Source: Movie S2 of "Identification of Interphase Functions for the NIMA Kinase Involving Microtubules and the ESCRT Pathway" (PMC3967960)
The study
NIMA is a protein kinase needed for entry into mitosis and was thought to act only at the nucleus during mitosis. The authors use genetics and live imaging in the filamentous fungus A. nidulans to ask whether it also has roles outside mitosis, in the cytoplasm and in polarized cell growth.

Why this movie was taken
To follow where extra NIMA goes in a living cell. The cell carries NIMA-GFP under the regulatable alcA promoter (strain CDS683), expressed by germinating spores in glycerol medium. The single grey channel is NIMA-GFP fluorescence; no other structure is labelled. One panel, live spinning-disc confocal imaging, one frame every 5.8 s, 110 frames, about 10.6 min in total, played at 15 frames per second. No clock or scale bar is visible in the frames shown. The paper does not state which end of this cell is the growing tip, and no drug treatment is given for this movie.

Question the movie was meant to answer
Where in the cell is ectopic NIMA-GFP found, and does its distribution change over time, and if so how?

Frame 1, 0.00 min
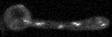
This cell is an *Aspergillus nidulans* germling: the round body is probably the swollen spore and the extension its germ tube, so the far end is the likely growing tip, though growth has not been shown. Several nuclei share one cytoplasm in such cells and enter mitosis nearly together, while microtubules position nuclei and carry cargo that sustains tip growth. NIMA normally accumulates before mitosis, helps open nuclear pores and activate mitotic events, and is then degraded. Here the alcA promoter, derepressed in glycerol, supplies extra NIMA-GFP, testing where the kinase goes when it is not limited to its usual timing.

At this moment NIMA-GFP occupies two pools. A dim pool fills the cytoplasm, leaving a darker region in the spore that is probably a vacuole. A concentrated pool forms short streaks at the spore neck, along the tube and near its far end, and the enlarged streak is a pair of joined lobes roughly along the cell axis. These could be spindles, spindle poles or chromatin of several nuclei in mitosis, or NIMA on cytoplasmic microtubules. With no nuclear or tubulin marker, one frame cannot decide; rapid travel would favour microtubules, whereas coordinated separation or loss would favour mitosis.

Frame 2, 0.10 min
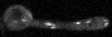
NIMA-GFP's concentrated pool is rearranged within one 5.8 s interval, so much of it is probably riding on, or binding to, something dynamic in the cytoplasm. The streak just inside the tube and the one midway along it are gone from their old positions, and two streaks now lie side by side between them; one interval cannot show which way each came. The joined lobes farther along are replaced by two separate streaks, NIMA-GFP now sits at the far end's apex, and another streak lies deeper in the spore.

That speed and lack of coordination weaken my spindle and chromatin readings. Short, axis-aligned streaks that relocate this quickly better fit NIMA on microtubules, perhaps at their growing plus ends, though motor-driven cargo remains possible. Streaks could also vanish and form anew or leave the focal plane, so individual tracks are uncertain over one interval. The dim cytoplasmic pool is essentially unchanged.

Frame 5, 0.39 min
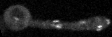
NIMA-GFP is now moving along the germ tube in a directed way, probably by tracking growing microtubule plus ends. Several streaks in the tube advance toward the far end, while the spore streak moves deeper into the spore, away from the neck. Such outward movement would fit microtubules growing from organizing centres between these regions. The lower mid-tube streak is brightest at its leading end and tapers behind, as plus-end comets do elsewhere, although motor-carried cargo could also trail. Speeds differ: one streak farther along only creeps forward and dims.

Near the far end, a streak appears to run along the cell edge to the apex. NIMA-GFP there brightens to a peak by about 0.29 min, then falls to a thin patch, as if arriving ends lose NIMA or shrink back. A bright pair now lies just behind the apex, its origin unclear.

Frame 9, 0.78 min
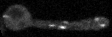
NIMA-GFP keeps moving outward at a fairly steady pace, but one streak now goes the other way. The streak that had been creeping and dimming advances at each step until it lies just behind the apex, and the spore streak reaches the opposite spore edge, as growing microtubule ends would. NIMA-GFP brightens to a spot at the apex at 0.49 min, then disperses within one interval, consistent with release when a microtubule stops growing at the cortex.

The pair behind the apex proves to be two independent structures. One creeps tipward, while its partner apparently runs back along the cell edge, accelerating to about three times the outward pace, and may join the bright mid-tube streak by 0.78 min. If the spore is about 6 µm across, a guess without a scale bar, even the fastest step is only about 0.5 µm/s, well below the 2 to 3 µm/s of kinesin- and dynein-dependent patches in A. nidulans (PMC3869923). An oppositely oriented growing end, or a shrinking end still carrying NIMA, therefore fits better than motor cargo, although the last steps could be a mistaken track. Mid-tube, the streaks regroup too ambiguously to track individually.

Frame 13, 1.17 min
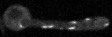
NIMA-GFP now travels repeatedly in both directions, supporting the view that it rides microtubule plus ends, some growing tipward and others probably toward the spore. Two mid-tube streaks keep advancing toward the far end, and both streaks behind the apex reach it by about 1.0 min. One of these is lost by 1.17 min while the other persists, so release occurs separately for each end.

As the first arrives, a fainter streak appears just behind it and runs back along the same edge, at about two to three times the outward pace, brightening as it goes. At roughly 0.2 µm/s, if the spore is about 6 µm across, this is still slow for a motor, and the gain of NIMA fits an end growing toward the spore better than a shrinking end. In mid-tube, a fragment leaves the bright streak toward the spore and apparently joins the next one, which later becomes two lobes; passing is as likely as splitting.

In the spore, NIMA-GFP fades at the outer edge by 0.97 min, and a separate streak appears nearer the neck, beside a darker area that could be a nucleus or a vacuole.

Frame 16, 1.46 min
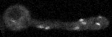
NIMA-GFP is now carried both ways along the tube at once, apparently on separate tracks. Beneath the shoulder near the tube's end, one streak advances tipward at each step, slowing slightly, while the one on the cell edge heads back toward the spore, speeding up. They pass between 1.36 and 1.46 min without lasting fusion, so some earlier "joinings" may also have been passing.

The edge streak returns no faster here than its neighbour advances, as expected if it marks a microtubule growing toward the spore. The pair nearest the neck also shifts spore-ward.

At the apex, NIMA-GFP fades, brightens again at 1.36 min and is gone by 1.46 min, when a faint streak appears on the edge just behind it, perhaps starting another spore-ward run. A deeper streak there, of unclear origin, barely creeps tipward. In the spore, the streak reaches the edge near the neck and fades; another appears deeper inside.

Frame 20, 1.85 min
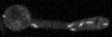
NIMA-GFP now moves toward the spore mostly at the outward pace, as plus ends of opposite polarity would. The edge streak beneath the shoulder keeps to the slow, steady pace of outward streaks, drawn out with a brighter leading end. It passes a tipward streak between 1.75 and 1.85 min without fusing. The neck pair also creeps spore-ward and closes into one streak.

The faint streak behind the apex holds near the edge until 1.56 min, then apparently runs back about three times faster before nearly stopping by 1.85 min. Even that is only about 0.4 µm/s if the spore is about 6 µm across, so a briefly faster growing end or a shrinking end that then pauses fits better than dynein-driven transport; crowding there could also have joined two different streaks.

NIMA-GFP also reaches both ends of the cell: the spore streak steadily crosses to the cortex opposite the neck and persists there as a spot, while the creeping apical streak speeds up after 1.65 min and nears the tip.

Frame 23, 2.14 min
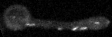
NIMA-GFP now also moves inward from the far side of the spore, so opposed traffic is probably a property of the whole microtubule array rather than of the tip alone. The spot that reached the cortex opposite the neck leaves it by 1.94 min, drawn out inward, then crosses the spore in two similar steps while dimming, at about the pace of the tube's quicker streaks. A microtubule growing inward from that side, perhaps distinct from the one that arrived, could explain this; fading could be NIMA loss or a change of focus.

Beneath the shoulder, a streak angling spore-ward meets an edge streak heading tipward. They form a V at 2.04 min, then lie separately in swapped order, most simply two structures passing on different tracks. Another streak runs spore-ward ahead of them.

The neck streak creeps into the spore, but a second lobe by 2.14 min suggests overlap or a new arrival rather than lasting fusion. The apical streak largely disperses, leaving a faint apex patch; the streak behind jumps tipward, then stalls, so its identity is uncertain.

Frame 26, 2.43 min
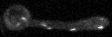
NIMA-GFP now shows fast movement toward the tip as well as away from it, so speed alone does not identify a return route. The streak that had passed beneath the shoulder appears to jump tipward by 2.24 min, several times faster than its next steps, then slows. It overlaps the formerly stalled streak behind the apex, leaving one bright streak there by 2.43 min. Kinesin-driven transport to a plus end could explain this run, but that crowded jump could also be a mistaken track. NIMA at the apex fades before this streak arrives.

Two edge streaks head spore-ward, one slowing steadily and the other barely creeping, as plus ends that slow or pause might. The neck pair extends into the spore. The spore's dim spot brightens at 2.24 min, making permanent NIMA loss a poorer explanation for its earlier fading. It may then cross the neck to become the new tube streak, favouring transport beyond a local shrinking end, though crossing tracks make its identity uncertain.

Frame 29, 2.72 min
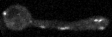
NIMA-GFP now builds up and disperses at opposite ends of the cell independently, which argues for local delivery and release rather than a cell-wide mitotic change. Behind the apex, the bright streak peaks at 2.53 min without advancing much, then fades by 2.72 min. The patch on the opposite flank meanwhile sharpens and moves spore-ward, slowing slightly, and a second lobe appears behind it. Release from one microtubule end and binding to another could link these events, but newly arriving NIMA is equally possible.

In the spore, NIMA-GFP forms two edge streaks by 2.53 min. One probably becomes the cortical spot opposite the neck, which brightens as the other disappears, fitting renewed arrival at the cortex. The streak from the neck keeps steadily inward but fades.

The tube's edge streak speeds up, then lengthens into two overlapping lobes. A vanished mid-tube streak may have run tipward to meet it; if so, it moved unusually fast, again resembling motor-driven transport, though this track is uncertain.

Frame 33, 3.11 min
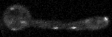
NIMA-GFP is again leaving the same regions in opposite directions, as expected if the tube holds microtubules of both polarities. The pair behind the apex separates: one member advances to the apical cortex, while the other heads spore-ward, slowing and fading at each step. The flank patch is gone by 3.01 min, just as a bright streak appears at the apex; it may have run there, or new NIMA may have arrived. By 3.11 min only one bright apical streak remains, through either merging or loss of one. The two mid-tube lobes overlap at 2.82 min, then draw apart, supporting passing rather than fusion, though antiparallel growth from a shared organizing centre is possible.

The neck-side tube streak creeps, then apparently runs about three times faster into the spore, so NIMA can cross the neck. At about 0.3 µm/s, if the spore is about 6 µm across, this needs no motor and could be an end growing into the spore. The cortical spot does not disperse on contact: it glides steadily along the spore edge, dimming, at about the pace of the tipward streak, as a microtubule bending along the cortex while still growing would.

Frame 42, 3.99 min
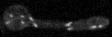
NIMA-GFP now passes between spore and tube in both directions, so the neck is open to two-way traffic, probably on microtubules of opposite polarity. One tube streak runs spore-ward, hesitates around 3.40 min, enters the spore and then nearly stops. Meanwhile a streak follows the spore edge outward to the tube entrance by 3.89 min, and another apparently takes the same route behind it by 3.99 min. Successive plus ends growing along a shared path would fit, though one bundle carrying motor-driven cargo could look similar.

NIMA foci multiply in the spore, from about three to six or seven scattered spots by 3.50 min, perhaps because more microtubule ends are growing there. Recruitment, splitting or movement into focus could also raise the count.

The bright tipward streak creeps, speeds up near 3.50 min, then slows as a second closes in. A shoulder streak heads spore-ward and apparently angles across the tube to its other edge. At the apex NIMA disperses by 3.31 min, reappears at 3.60 and is gone by 3.89, again local and transient.

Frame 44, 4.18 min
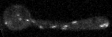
NIMA-GFP reaches both ends of the cell at once here, as independent microtubule ends arriving at opposite cortices would produce. The two bright streaks behind the apex advance together at a similar pace; the leader meets the apical cortex by 4.08 min and stops advancing, while its follower keeps coming until the two join along the apex at 4.18 min. This looks like queued arrival faster than release, so NIMA accumulates briefly. In the spore, another streak compacts into a spot at the cortex opposite the neck and stays there.

The V-shaped mid-tube structure opens: one arm moves tipward while the other goes spore-ward after a pause, alongside the lower streak. Both keep modest speeds, better fitting antiparallel plus ends than fast motor transport.

The two neck streaks follow one another into the tube, supporting a shared outward path. Farther along, a faint streak appears at 4.08 min and brightens tipward, perhaps a newly growing end or one entering focus. Spore foci rearrange too much to track individually.

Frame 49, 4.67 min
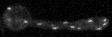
NIMA-GFP that gathered behind the apex now redistributes in several directions, so the joining I described at 4.18 min was probably overlap of separate microtubule ends rather than one merged pool. By 4.38 min the pair resolves into three foci. One advances to the apical cortex on the opposite flank, while another leaves the apex between 4.57 and 4.67 min and runs spore-ward along the edge. That single step is about twice the average outward pace, within the range of the faster tipward streaks, so an oppositely oriented growing end is enough to explain it, although crowding leaves its identity uncertain.

The shoulder streak heads tipward throughout, slowing until 4.47 min and then speeding up, as a microtubule end growing at a variable rate might. Mid-tube streaks exchange positions too quickly to pair confidently.

In the spore, NIMA briefly forms an arc, perhaps on microtubules curving around a nucleus or vacuole. Cortical spots come and go at different sites, and another streak approaches the neck, slowing and brightening, so delivery to the spore cortex has no single fixed target.

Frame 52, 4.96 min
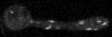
NIMA-GFP now makes a fast tipward run that lasts more than one interval. The upper mid-tube streak creeps until 4.77 min, then appears to advance about three to four times farther in each of the next two steps. The shoulder streak also speeds up toward the tip and becomes two-lobed, perhaps as two ends overlap.

A fast run need not mean a motor. If the spore is about 6 µm across, a guess without a scale bar, these fast steps are roughly 0.3 µm/s, near microtubule growth rates reported in *A. nidulans* and well below the 2 to 3 µm/s of kinesin- and dynein-dependent patches there (PMC3869923). The creeping streaks may instead be slowed or pausing ends, and some pairings could be wrong.

In the spore, NIMA tightens into a cortical spot at 4.77 min, then dims and moves inward at about the pace of tube streaks, as an inward-growing end would. Other spore foci apparently leave through the neck. One apical focus disperses while its neighbour stays nearby, so release remains local. Along the lower edge near the tip, streaks change too much to pair.

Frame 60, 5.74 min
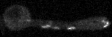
NIMA-GFP from the tipward half of the cell now converges on the apex faster than it is released. By 5.25 min no streaks remain between mid-tube and tip except one on the lower edge, and a bright focus sits at the apex with more NIMA queued behind it. The edge streak, after a hesitation until about 5.45 min, reaches the apical flank by 5.64 min. NIMA then spreads from separate foci into an arc lining the apex by 5.74 min. Several microtubule plus ends converging there would produce this; convergence of this kind is known in growing *A. nidulans* tips. It supports, but does not prove, that this end is the growing one.

Mid-tube, two streaks close up by 5.45 min and continue tipward together, while their lower neighbour barely shifts and another streak emerges ahead of it. The spore spot moves inward and is lost; a streak appears nearer the neck by 5.35 min, possibly the same one. The cytoplasmic pool does not brighten; it goes on fading slowly and evenly, as bleaching would, so this is redistribution, not new expression.

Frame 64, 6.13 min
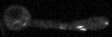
NIMA-GFP release at the apex now outpaces delivery. The apical arc collapses into one compact bright spot by 5.83 min, strengthening the idea that several plus ends meet at a common site. The spot then dims step by step almost in place, with no streak visibly running back. NIMA therefore probably dissociates locally into the cytoplasm as these ends stop growing, though loss of focus could contribute.

A new tipward group is forming behind it. The leading mid-tube streak advances steadily, and a follower apparently catches up in one fast step by 6.03 min; by 6.13 min they lie side by side, like separate ends on neighbouring tracks. Two foci behind slow and fade, so NIMA may also be lost before reaching the tip.

The third of the tube nearest the neck empties by 5.93 min. Its streaks probably moved tipward, but one could have run into the spore, where a second streak appears beside the one moving steadily inward. Both spore streaks fade by 6.13 min.

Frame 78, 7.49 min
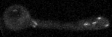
NIMA-GFP completes another delivery to the apex, and spore-ward traffic then appears. The side-by-side streaks keep pace toward the tip, as separate growing plus ends would, and draw together behind the apex by 6.81 min. By 7.00 min NIMA peaks as one intense apical spot, with another streak just behind. Because the tube behind has almost emptied, this is probably convergence of existing NIMA rather than new expression.

The spot is gone by 7.29 min, when two streaks lie behind the apex. If correctly paired, both move spore-ward by 7.49 min, keeping their spacing at about the outward pace. Oppositely oriented growing ends would fit that better than fast dynein transport, though a slow carrier is possible. NIMA also reappears at the apex and flank, so release there is brief.

Near the neck, a streak runs tipward while another separates from it and heads spore-ward in nearly equal steps from 6.42 to 6.90 min, more like two ends growing apart than one end reversing. In the spore, NIMA glides along the cortex at about 6.7 to 6.9 min, then lines an almost continuous path from the dark region to the neck at 7.20 min, probably along a microtubule or bundle. Two streaks at the neck then move outward into the tube, again suggesting a reused path.

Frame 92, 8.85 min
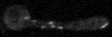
NIMA-GFP's concentrated pool now shifts mostly to the neck half of the tube, so travel toward the spore can dominate traffic for a time. The returning streaks I described at 7.49 min keep heading spore-ward and bunch mid-tube by 7.97 min, while the neck streaks advance tipward, close up and then stall near the oncoming group until 8.36 min. The two groups mingle there, so individual identities are uncertain. The modest pace still favours oppositely oriented growing ends, perhaps from an organizing centre in the tipward half, although slow transport remains possible.

One streak near the tip runs the other way, apparently passing a returning streak, and reaches the apex, where NIMA peaks as a spot at 7.88 min and is gone by 8.08 min. With the apex bare, a lower-edge streak then apparently runs tipward and stretches along the apical flank by 8.85 min, resuming delivery by a single end.

In the spore, a cortical spot opposite the neck slides along the edge before disappearing. A brief thin arc beside the dark region strengthens my guess that microtubules curve around a nucleus or vacuole.

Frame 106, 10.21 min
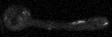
NIMA-GFP's concentrated pool shifts back to the tipward half, showing that the spore-ward bias at 8.85 min was temporary. The crowded neck-half group breaks up: some NIMA reaches the spore neck by 9.34 min, while three tube streaks head tipward by 9.72 min. The lower-edge streak keeps a fairly steady pace to the apex by 10.21 min, as a single growing microtubule end would.

The streak that was beside the apex appears to round it by 9.34 min and run spore-ward along the opposite edge to the shoulder by 9.72 min. If correctly tracked, this could be a plus end growing around the cortex; release followed by binding to another end is an alternative. It then probably overlaps two oncoming tipward streaks, leaving an elongated chain that reads as passing traffic rather than fusion.

In the spore, a cortical spot slides along the edge from about 9.53 to 10.12 min, again resembling growth along the cortex. A second, brighter spot on the neck side at 9.72 min curves along the edge toward the neck, and NIMA then appears at the tube entrance by 9.92 min and moves outward, probably as the same end growing out of the spore.

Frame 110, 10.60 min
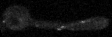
NIMA-GFP leaves the apex within one interval: the single streak there is gone by 10.31 min with no visible return streak, favouring local dissociation as a microtubule stops growing, although loss of focus is possible.

Along the lower tube edge, NIMA keeps moving outward as a series. One streak advances tipward in nearly equal steps until 10.50 min, a second follows at about the same pace, and a third appears near the neck. Successive plus ends growing along a shared path would explain this, supporting the reused route. A spore-ward streak moves about half as fast; it forms a V with the leader at 10.50 min after they pass, then lies beside the follower. The leader is then barely detectable, so NIMA may be lost before the tip. Streaks near the shoulder mostly stall, perhaps on paused ends.

In the spore, the neck-side foci fade while one cortical spot opposite the neck persists. The cytoplasmic pool is now only a little over half as bright as at the start, after an even decline best explained by bleaching. Recurrent, uncoordinated traffic with no sudden change in that pool continues to favour plus-end tracking over mitosis, though a microtubule marker in this cell would be needed to prove it.

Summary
NIMA-GFP occupies a dim cytoplasmic pool and bright, short-lived foci that probably ride growing microtubule plus ends. At 0.00 min the foci could have been spindles, but within 5.8 s they rearranged without coordination. From 0.39 min they moved outward along the germ tube and across the spore, and by 1.46 min traffic ran both ways, with foci passing rather than fusing. That fits microtubules of opposite polarity. Foci reached the apex and the spore cortex, stayed for a few seconds to about half a minute, then dispersed (apex after 3.11 and 4.18 min; spore cortex repeatedly), although some glided along the cortex instead. Delivery outpaced release at 5.74 min, when NIMA lined the apex as an arc. It then became one spot and dimmed in place by 6.13 min. Another peak came at 7.00 min, foci shifted toward the neck half by 8.85 min, and tipward traffic resumed by 10.21 min. The number of foci rose to about 12 per frame around 4 to 5 min and was 7 to 8 near both the start and the end. The cytoplasmic pool lost about 45% of its signal in a smooth decline, as bleaching would cause, and most of the dimming of the foci follows it.

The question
The movie answers this clearly for location and change, but only partly for mechanism. Ectopic NIMA-GFP is spread through the cytoplasm and concentrated in mobile foci in the spore, along the tube and at the cell ends. Its distribution changes within single 5.8 s intervals: foci travel both ways, gather at the apex and disappear. The frames from 0.10 to 1.46 min show the movement; 3.11, 4.18, 5.74 and 6.13 min show apical arrival and loss. No persistent nuclear accumulation is recognizable, though nuclei are unlabelled. Plus-end tracking is the best reading. Companion movies of the same paper support it: NIMA-GFP and EB1 foci coincide in the same frames (correlation 0.73, against 0.36 between unmatched frames, with bleed-through not excluded), and EB1 foci move both ways at a similar typical pace. If the spore is about 6 µm across, typical NIMA foci move at about 0.1 µm/s and the fastest at about 0.5 µm/s, below the 2 to 3 µm/s of motor-dependent patches in A. nidulans (PMC3869923). Slow carriers and focus changes remain possible in this cell. Whether normal NIMA levels behave this way is not tested.

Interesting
First, the apex shows no net advance in 10.6 min (within about 0.3 µm) despite repeated NIMA arrival. Delivery may not be enough for growth, or growth may be slow, paused or at the other end. I am sure extension is small, but unsure why. Longer imaging with a wall or polarity marker, with NIMA induced or repressed, would test this.

Second, foci often travel spore-ward at about the outward pace, suggesting plus ends growing from organizing centres in the tipward half. I am moderately confident; the few faster runs have uncertain tracks. Imaging NIMA-GFP with tagged EB1, tubulin and a spindle pole marker in one cell, faster and with dynein inactivated, would separate growth from transport.

Third, the spore's dark region stays far from the tube side for about nine minutes but lies on the opposite side at 10.60 min. Smaller dark patches appear there briefly at about 3 to 4.5 min and again from about 8.3 min, while the first is still visible. That favours one structure leaving focus as another enters over a single one moving. Either could be a vacuole or nucleus. I am confident of the change, not the identity. Nuclear and vacuolar markers in z-stacks, with and without benomyl, would test this.

